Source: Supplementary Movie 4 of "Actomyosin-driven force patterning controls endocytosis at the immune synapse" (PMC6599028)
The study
The authors place primary mouse spleen B cells on soft polyacrylamide gels (about 500 Pa) coated with the antigen hen egg lysozyme, which their receptor recognises. Fluorescent 0.2 µm beads in the gel are tracked, and the stress the cell puts on the gel is calculated from their displacements (traction force microscopy).

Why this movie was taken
It compares B cells lacking myosin II (MYH9 deleted in B cells with CD21-cre; left, "MyoII KO") with wild-type B cells (right, "MyoII WT"). The frames are calculated stress maps, not direct images of cells. Colour reports stress magnitude; no colour scale is printed, but dark blue is presumably low and yellow higher. The white outline is presumably the cell mask, and the black arrows presumably local stress direction and size. In this study recording began before cells arrived on the gel. The clock runs from 00:00 to 20:00 (min:s), about 5 s per frame. Scale bar 2 µm.

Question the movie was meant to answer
Does the stress a B cell exerts on an antigen-coated gel depend on myosin II, in size, place or time?

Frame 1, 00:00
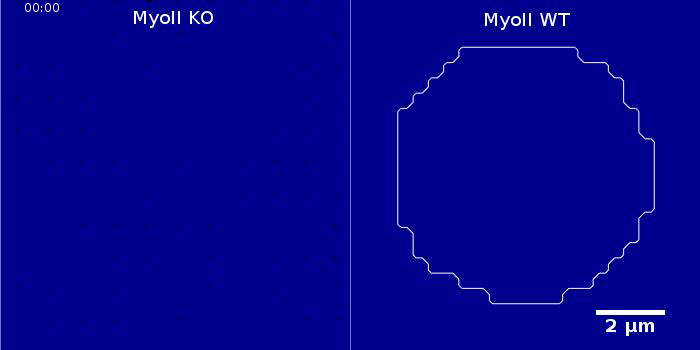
A B cell gathers antigen through its B-cell receptor: binding to hen egg lysozyme on the gel triggers signalling and actin remodelling, and the cell spreads into an immune synapse where it can pull on antigen and internalise it. In other work on B cells, antigen held on a membrane is extracted partly by mechanical force, and deleting myosin IIA roughly halves that extraction without abolishing it (PMC5986709). Non-muscle myosin II is the obvious candidate motor, since its bipolar filaments slide actin filaments together and contract the cortex, and receptors bound to antigen could pass that tension to the gel. Actin polymerisation and retrograde flow could also pull without it. Myosin IIA is the only class II myosin lymphocytes express (PMC5986709), so deleting its heavy chain, MYH9, tests how much of the force needs this motor.

At 00:00 neither map shows any load: both are uniformly at their lowest level, with only speck-sized marks on the knockout side that are probably near-zero stress vectors. A first image taken before the cells arrive would be the displacement reference, so zero here is probably set by the calculation rather than measured as a cell at rest. The wild-type mask is about 7.5 µm across, plausible for a mouse B cell, but it carries no stress and may have been drawn from another time. The knockout has no outline, so it has probably not yet landed. This says nothing yet about myosin II.

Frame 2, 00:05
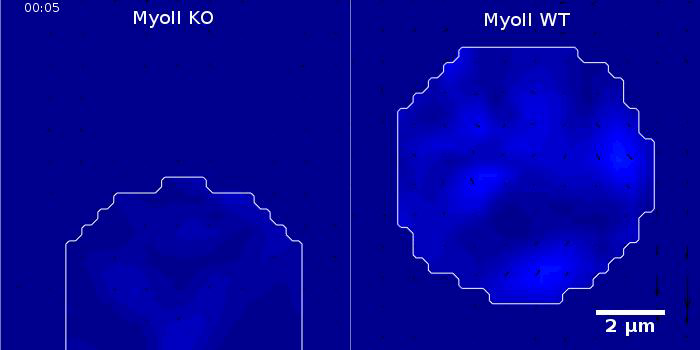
The wild-type B cell now loads the gel weakly, in separate patches near two parts of its edge and inside the footprint, with a quieter zone between them. The short arrows show no clear common inward direction, so this is not yet an organised contraction. Early receptor-antigen contacts, coupled to actin protrusion or flow, could produce such scattered tugs within seconds. Bead-tracking noise could too: longer arrows lie outside the cell, where the colour map stays at its lowest level, so the apparent confinement of stress to the footprint may partly come from the mask. The wild-type outline has not changed, so it gives no sign of spreading.

The knockout cell now has an outline, cut off by the field edge, and its stress is fainter still. That fits a loss of motor-driven pulling, but a later landing would look similar, and a noisier bead field on the wild-type side would also widen the gap; one interval cannot separate them.

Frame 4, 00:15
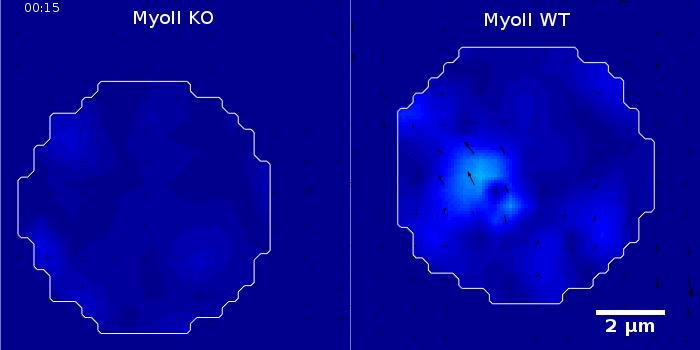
The wild-type B cell now concentrates force at an interior, off-centre site. Over the interval the edge patches shift and weaken, a faint interior patch forms, then stress there rises sharply in the last 5 s, well above earlier flicker. The main patch pulls outward toward the nearer edge, a smaller neighbour roughly the opposite way, with a minimum between them. This diverging pair, not aimed at the cell centre, is unlike coordinated centripetal contraction. Local actomyosin tugging on bound antigen is possible, as is an actin protrusion pushing into the gel; one mistracked bead could also distort the map. Persistence or recurrence would favour the cell.

The knockout cell's mask slides about 1.5-2 µm per 5 s into full view, too fast for crawling, so the cell is likely drifting as it settles. Its stress stays near the lowest level, but without stable adhesion this cannot yet be attributed to missing myosin II.

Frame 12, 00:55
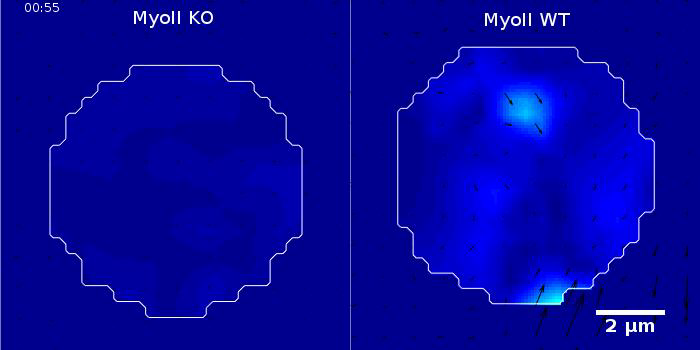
The wild-type B cell now pulls in discrete, short-lived pulses. Its first interior site relaxes by 00:30, then reloads near the same place at 00:40 while a second site appears about 2.2 µm away. By 00:50 both are much stronger and pull toward each other, as expected if a contractile actomyosin element links two antigen-bound patches. Five seconds later the first site has collapsed and the second has weakened and turned. Such rapid loss suggests an anchor slipped, a receptor-antigen bond broke or the motor array disassembled; the map cannot say which. Recurrence and convergence make a single tracking error less likely than I allowed at 00:15. The new inward-pointing edge patch is less secure, because its arrows are longer outside the cell.

The knockout cell stops drifting after 00:20, its mask then shifting only slightly, yet it produces no comparable pulse. That strengthens the case that pulsing needs myosin II, though weak contact with the antigen remains possible.

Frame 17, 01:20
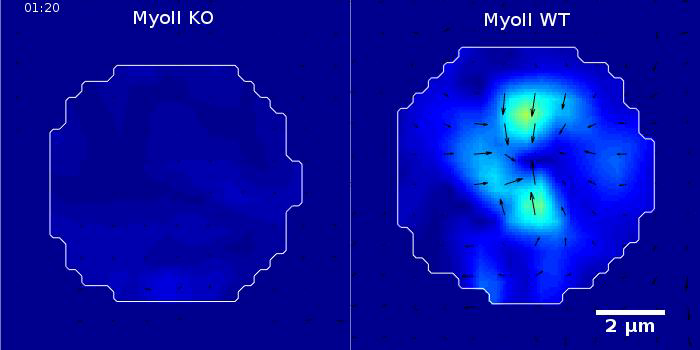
The wild-type B cell now makes its first organised contraction of the whole synapse: antigen-bound patches on all sides pull toward a common point near the middle of the footprint. It first loses the earlier loading. Stress at 01:00 is split among sites pulling in conflicting directions, then mostly relaxes by 01:05. From 01:10 two sites reload with inward arrows and strengthen together, and by 01:20 an opposite site and a weaker flank have joined, giving the highest stress so far. A build-up over about 15 s, with recruitment from separate sites, suggests a shared contractile actomyosin network pulling on several receptor-antigen anchors. The central minimum is where opposing pulls cancel. Centripetal actin flow could give the same pattern.

The edge patch vanishes and returns at 01:10 with the same long arrows outside the cell, so it is probably a tracking error.

The knockout cell shows only flicker, consistent with myosin II powering this contraction, although its antigen contact remains unverified.

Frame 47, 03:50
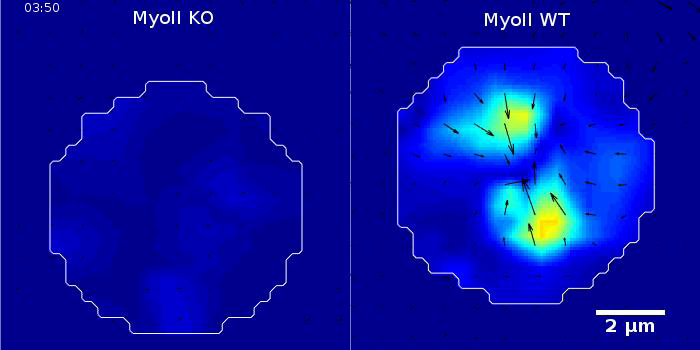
The wild-type B cell now keeps its synapse under inward tension for most of 2.5 min, but in surges a few seconds long: arrows keep returning to a point near the middle of the footprint while the load dips at 01:50, 02:30 and 03:15. The strongest pull moves between sites. Three sites share the load at 01:45, one dominates at 02:10, and at 02:45 three sites pull inward together at the highest stress so far. By 03:25 the peaks have subsided, but a weaker inward pull remains, and two sites have reloaded by 03:50.

A persistent contractile network with changing antigen-bound anchors would explain this: myosin II probably keeps the actin under tension, while clutch engagement, bond rupture or local motor assembly makes individual sites surge and fail. At 03:00 the concentrated pull faces a broader, weaker one, as force balance across a connected network requires. Whether antigen is extracted at these sites cannot be seen. One flank near the edge flashes outward for single time points at 03:20 and 03:45, so it is probably bead mistracking.

The knockout cell's outline drifts by about 1 µm, and its stress stays faint and without convergence. From about 03:00 a weak patch stays at one place near its edge, opposite an even earlier one. If it has engaged antigen, residual actin flow alone is not producing the wild-type pattern.

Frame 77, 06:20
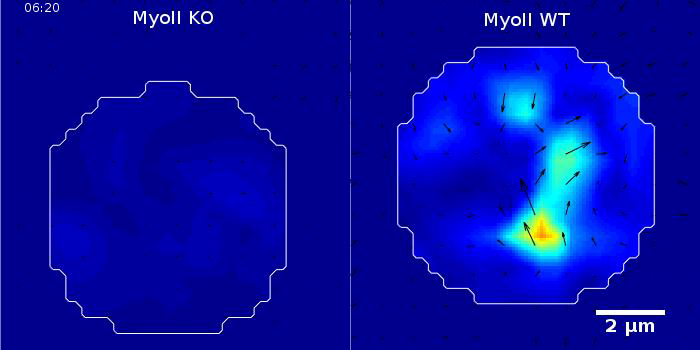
The wild-type B cell relaxes and then reloads the same part of its synapse, so its contraction is renewed in cycles rather than held steady. At 04:05-04:15 pulls from all sides converge, close to the earlier maximum. The load then falls unevenly, with a partial rebound at 04:55, until only weak opposed pulls remain at 05:05. The two main sites reload by 05:25, and at 06:00 both peak together in another strong contraction of the synapse. Their return within about a micron suggests lasting antigen-bound anchors, or a cortical zone where actomyosin reassembles, rather than complete detachment.

After 06:05 the contraction becomes less centripetal: a band along one flank turns toward the cell edge, and by 06:20 the opposing site has weakened. The network may have lost an anchor or split into local arrays. Nearer that edge, an outward peak appears for single time points at 05:40, 05:50 and 06:00, always at the same place and direction; a repeatedly mistracked bead is the likeliest cause, though a brief outward push cannot be excluded.

The knockout cell's outline slips about 1 µm and returns between 04:25 and 04:40. It shows only faint patches and no cycle, again consistent with myosin II driving the pulses.

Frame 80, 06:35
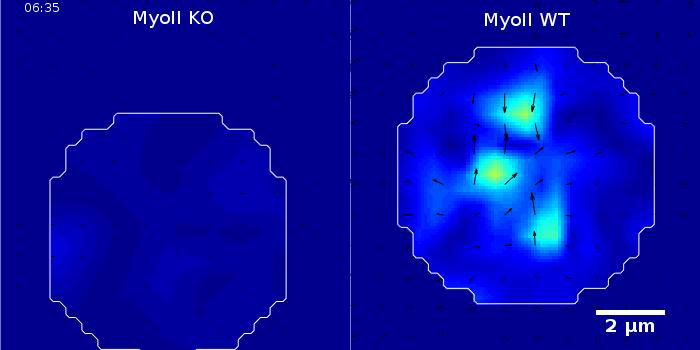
The wild-type B cell lets one contraction run down and then pulls locally inside its synapse. The dominant site loses nearly half of its load by 06:30, and the outward-turning flank band fades with it. By 06:35 the opposite site has reloaded, and a new patch near the middle of the footprint has gone from almost no stress to a peak within 5 s. These two sites lie about 2 µm apart and pull toward each other across a narrow minimum, as at 00:50. A short actomyosin array linking antigen-bound patches would probably produce this, adding interior pulling to the wider centripetal contraction. The older site persists, weaker but still pulling inward, so its anchor is probably retained. The new patch rests on one time point, so mistracking remains possible.

The knockout cell's mask shifts about 1 µm again, reaching the field edge, with only faint stress. If this is real movement, its adhesion is loose, so weak antigen contact could contribute to its low force alongside missing myosin II.

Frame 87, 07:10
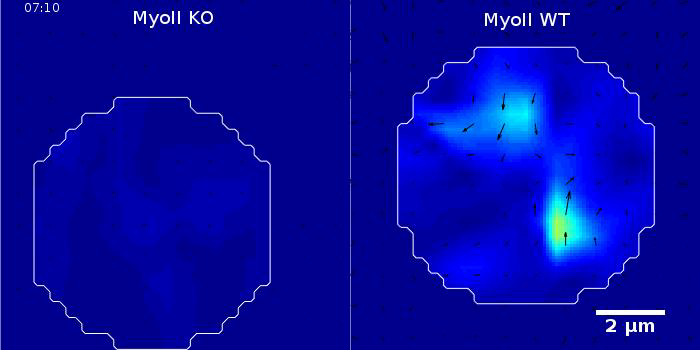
The wild-type B cell completes another short cycle, nearly releasing the gel and then contracting again between the same two parts of its synapse. The interior pull noted at 06:35 lasts only about 5-10 s: it is weak but similarly directed at 06:40, and gone by 06:45. The two outer sites also unload, leaving little stress at 06:50. By 07:00 both have reloaded in nearly their old places, pulling toward each other. They then alternate: one peaks at 07:05 while its partner is almost unloaded, and the partner peaks at 07:10 as the first weakens.

Return to the same places within 10 s suggests that the antigen-bound anchors survive while the actomyosin linking them loses and regains tension, though new bonds could form there. The alternation means that weaker, more spread pulls must balance each peak. By 07:10 the weaker site turns partly toward the cell edge, where the arrows reverse within 5 s, so that edge signal may be noise.

The knockout cell shows only faint flicker. Its outline steps back by nearly 1 µm and stays unsettled, so the shift at 06:35 was a to-and-fro rather than a departure, and could be jitter of the mask.

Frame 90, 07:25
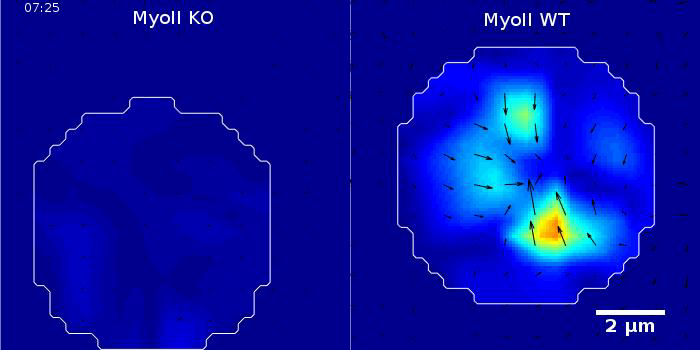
The wild-type B cell turns its two-ended pull into a contraction of nearly the whole synapse, as at 01:20, but this time without first releasing the gel. The two opposed sites keep their load through 07:15 and 07:20. Within the last 5 s the stronger one rises sharply, while a flank that had shown only weak inward arrows joins with a broad inward pull, and the far side adds a fainter one. As the flank engages, the strongest site's pull rotates toward it, balancing the combined pull of the other two. That is expected if one connected actomyosin network links all these antigen-bound anchors, and harder to explain by independent local tugs. New myosin II assembly or a newly engaged receptor-actin link could have recruited the flank; the map cannot separate them.

The outward edge pull seen at 07:10 is gone by 07:15, supporting noise.

The knockout cell still shows only faint patches, which come and go on the same two flanks and do not converge, so it does not build a comparable network-wide contraction.

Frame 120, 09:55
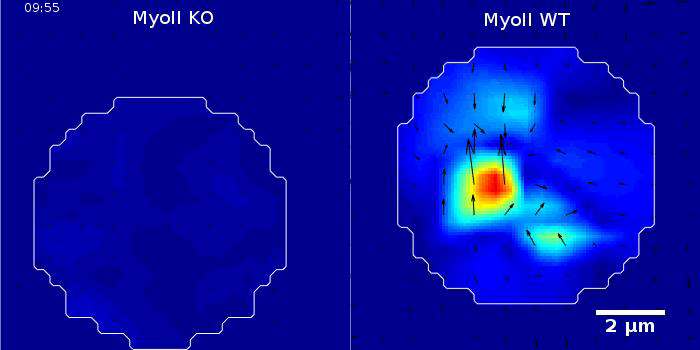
The wild-type B cell contracts its whole synapse, then pulls through a deeper site that switches on and off, and nearly lets go of the gel in between. The earlier contraction renews at 07:35 and has largely subsided by 07:55. An interior site then loads abruptly for one time point at 08:00 and again at 08:20. At 08:40 three sites pull inward together, two of them strongly. From 09:05 the interior site, about 2 µm from the strongest of these, carries most of the stress until 09:30, apart from one gap at 09:15. By 09:35 it is silent, and through 09:45 almost all stress is gone. At 09:55 the interior site returns within 5 s to its former strength.

Tension may pass from one antigen-bound patch to another as anchors slip or motors disassemble, with the deeper site engaging all or none. But it jumps between near-zero and almost the same peak while little visible pull opposes it, so repeated misassignment of one bead is a serious alternative; its recurrence alone does not rule this out. The general release at 09:35-09:45 is better supported, because all sites fall together.

The knockout cell's outline slides by about 1.5 µm and returns, while its faint patches stay at the same places on the gel, without a comparable contraction.

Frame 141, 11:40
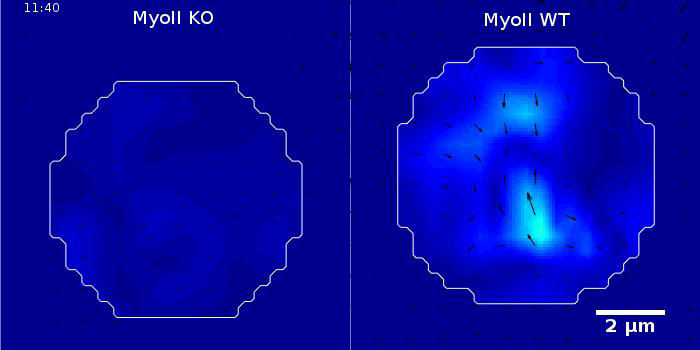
The wild-type B cell loses its interior pull within 5 s, releases most of its load, then rebuilds contraction between opposed parts of its synapse. At 10:00 the interior site has given way to an outward peak nearer the edge, gone 5 s later and probably mistracked. By 10:05 little stress remains, so the load was released rather than handed to another anchor. By 10:30 two sites about 3 µm apart pull toward each other, and at 10:40 the interior site joins them for one time point in the interval's strongest contraction. One of the pair then keeps its load while the other spreads into a broad, weaker pull by 11:05 and concentrates sharply by 11:20. Tension was probably shared among several weak antigen-bound links and then gathered onto fewer, although renewed actomyosin assembly near one anchor would look the same. By 11:40 both sites have weakened but still converge, so the network relaxes without fully letting go. An outward edge peak at 10:25 lasts one time point and has arrows beyond the mask, as expected for a tracking error.

The knockout cell's outline shifts by well under 1 µm and its stress stays faint, on the same two flanks, without convergence or a pulse. This longer comparison again supports myosin II as the driver, although its antigen contact is still unverified.

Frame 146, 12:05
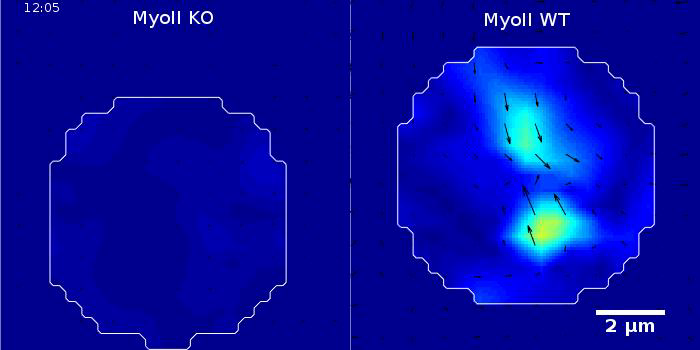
The wild-type B cell reloads its two opposed anchors, so the partial relaxation at 11:40 was a pause in a contraction that never quite let go. Tension first fluctuates weakly: one site rises at 11:45 and eases by 11:50, and a flank pulls inward with both sites at 11:55, then fades. From 12:00 the two main sites strengthen together, and by 12:05 both pull toward each other, the stronger at only a middling level for this cell.

A simultaneous rise at opposite ends is what force balance predicts if one actomyosin array spans both antigen-bound patches. Starting from retained anchors, it probably needs only motor re-engagement to regain tension within 10 s. The weaker site's load also extends about 0.7 µm inward, perhaps because actin flow moves bound antigen or links engage deeper in the synapse.

The knockout cell's outline wanders by about 0.7 µm while its stress stays faint and without convergence, so loose adhesion remains a possible contributor alongside missing myosin II.

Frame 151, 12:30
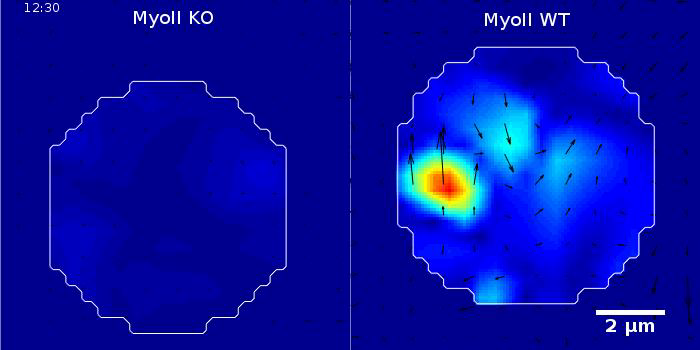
The wild-type B cell keeps contracting between its two opposed anchors for another 20 s, then the pattern breaks. By 12:10 the site that led at 12:05 has lost much of its load; at 12:15 its partner surges while it partly reloads, and by 12:20 weaker flanks also pull inward. The connected actomyosin network thus probably shifts tension between retained antigen-bound anchors without letting go.

By 12:30 one anchor still pulls inward, but its partner has given way to a broad, weak pull turned partly outward. A flank with almost no stress at 12:25 now carries the interval's strongest load, directed along the cell edge. A sudden anchor engagement or local actomyosin tug could do this, but little visible pull opposes it, and longer arrows also appear outside the cell. This makes bead mistracking a serious alternative; persistence would favour the cell.

The knockout cell shows only faint stress on its flanks and an outline jittering by up to about 0.9 µm, with no comparable contraction.

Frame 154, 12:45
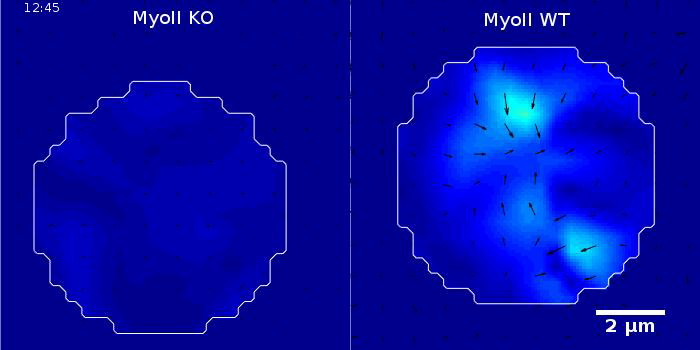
The wild-type B cell drops the sudden flank load within 5 s and returns to a weaker contraction, in which one lasting anchor keeps pulling inward while the pulls around it change. The flank peak of 12:30 is gone by 12:35 and does not return, which favours bead mistracking over a real anchor, although a quickly broken receptor-antigen link would look the same.

The anchor that was already pulling inward stays loaded throughout. At 12:35 a site near the opposite edge pulls obliquely across the synapse; by 12:40 that site is nearly silent, and an interior patch about 2 µm from the anchor pulls straight back across a narrow minimum. By 12:45 the edge site has reloaded, but it pulls sideways, and only a weak interior pull still opposes the anchor. Tension in the actomyosin network is probably passing between antigen-bound links on that side, since force balance requires some opposing pull, here too spread or weak to stand out. Mobile motor arrays could produce the same alternation.

The knockout cell remains near baseline, without any such paired contraction.

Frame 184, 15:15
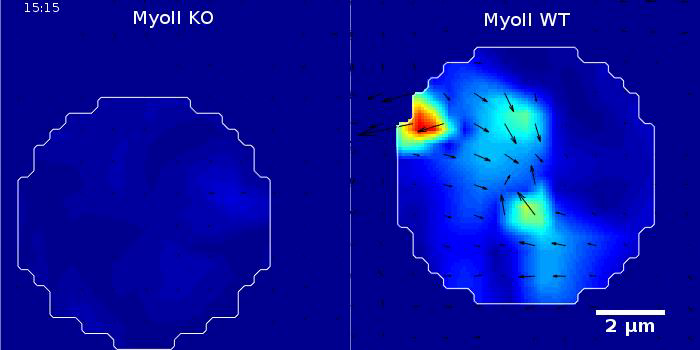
The wild-type B cell renews its inward contraction and, from about 14:25, carries one end of the load deeper in its synapse. One anchor stays in nearly the same place and pulls inward throughout, while the load facing it keeps moving. At 13:35 the strongest site, about 4 µm away near the opposite edge, pulls sideways across the synapse; 5 s later the facing load lies deeper and the two pulls meet head-on. Most stress is lost by 14:05. After 14:25 an interior patch only about 2.7 µm from the anchor carries the facing load, and at 15:10 it reaches the interval's strongest interior pull. Antigen drawn inward by actomyosin could shorten this span, but so could tension passing to a deeper receptor-antigen anchor. A patch beside the interior site pulls outward at 14:25 and again at 15:10, so the network is not uniformly centripetal.

Very high edge stress points outward at 14:30 and 15:15, each time for one time point at the same place, with long arrows continuing past the mask. It is probably bead mistracking, although protrusion or an outside pull on the gel is possible.

The knockout cell's outline slides by almost 2 µm, reaching the field edge near 15:00, and starts back. Its stress stays faint, without convergence, so 2.5 more minutes have not revealed a delayed contraction.

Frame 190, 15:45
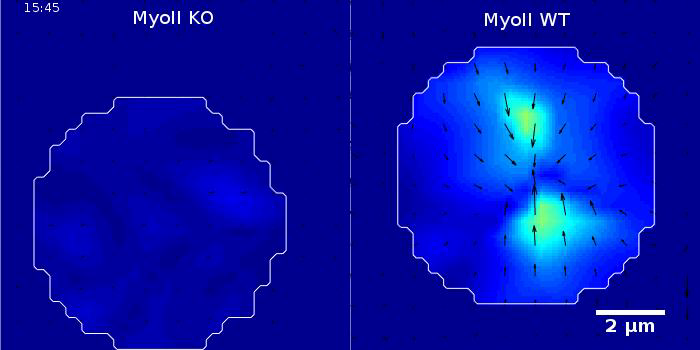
The wild-type B cell surges at its deeper anchor, then evens the tension out between both ends of its contraction. The interior site strengthens sharply by 15:20 and peaks at 15:25-15:30, pulling obliquely inward against a weaker, broader load from the opposite site and one flank. As it subsides, that flank joins more strongly at 15:40, and by 15:45 two similar pulls meet nearly head-on, with weaker arrows converging around them. Myosin II probably tightened the network through a few strongly engaged antigen-bound links, whose partial release or motor disassembly let tension spread.

The two sites stay about 2.6-3.2 µm apart without progressive shortening, favouring a retained deeper anchor over antigen still being drawn inward. The outward edge stress of 15:15 is gone by 15:20, supporting mistracking; another outward patch lasts only one time point at 15:25.

The knockout cell's outline slides back by about 1 µm. A faint patch recurs on one flank at the same place on the gel despite that movement, perhaps weak myosin-independent pulling on a fixed contact, or a lasting offset in bead position, but no contraction follows.

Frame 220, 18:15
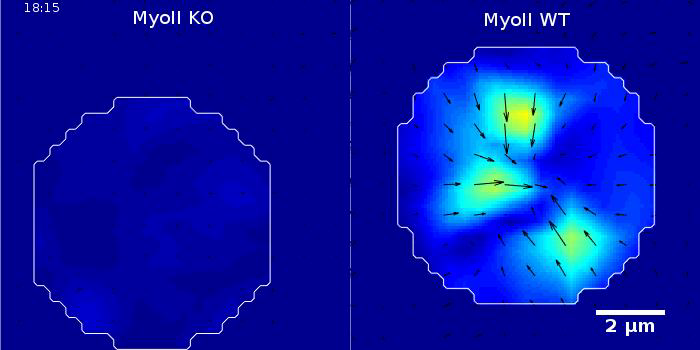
The wild-type B cell contracts harder than at any earlier time, while repeatedly changing which sites carry the load and where the pulls meet. At 16:00 one end drops out for a single time point and is back at full strength by 16:05. At 16:10 an interior site pulls in the same direction as one outer site, moving the convergence zone about 1.5 µm, and by 16:35 three regions again pull toward the middle. After a relaxation at 16:50, two opposed sites only about 2.2 µm apart dominate, a broad flank pulls in beside them, and total load peaks at 17:35-17:55 before spreading to three separate sites by 18:15. Myosin II probably re-tensions one connected actin network, with more antigen-bound links now engaged at once, so the contraction centre follows the changing force balance. One end of the load is nearer the edge again at 18:15, so the deeper anchor I favoured at 15:45 was not lasting.

The outward edge peak of 15:15 returns in brief flashes, at 15:55, 16:30, 16:40-16:45, 17:05, 17:35 and 17:50, always at one place and pointing outward, often with long arrows beyond the mask. It is probably one repeatedly mistracked bead.

The knockout cell's faint flank patch recurs through about 17:40 without building into contraction; its outline wanders by more than 1.5 µm while the patch stays put on the gel.

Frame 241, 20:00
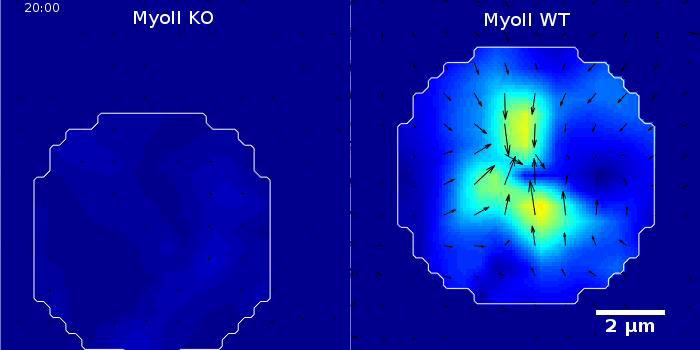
The wild-type B cell tightens its synapse again and is still contracting when the movie ends. At 18:30 an interior site and a band across the opposite flank pull strongly together, their peaks about 1.7 µm apart. The interior peak is gone at 18:50, back in nearly the same place at 19:10 and gone again by 19:25, while an outer site and the opposite band keep pulling inward. At 19:30 the two main sites surge together, the last strong contraction. Myosin II probably keeps one actin network tense while individual antigen-bound anchors engage and release, although local motor reassembly fits too. By 20:00 a flank has rejoined, and three regions converge below the earlier peaks. The outward edge peak flashes again at 18:20, 18:35, 18:55 and 19:10 in its usual place, so it is probably mistracking.

The knockout cell's outline wanders by about 1.4 µm, with stress still faint and without convergence. Over 20 min, this pair supports myosin II being needed for large, centripetal, pulsed stress, but it is one cell of each type, and the knockout's antigen contact remains unverified.

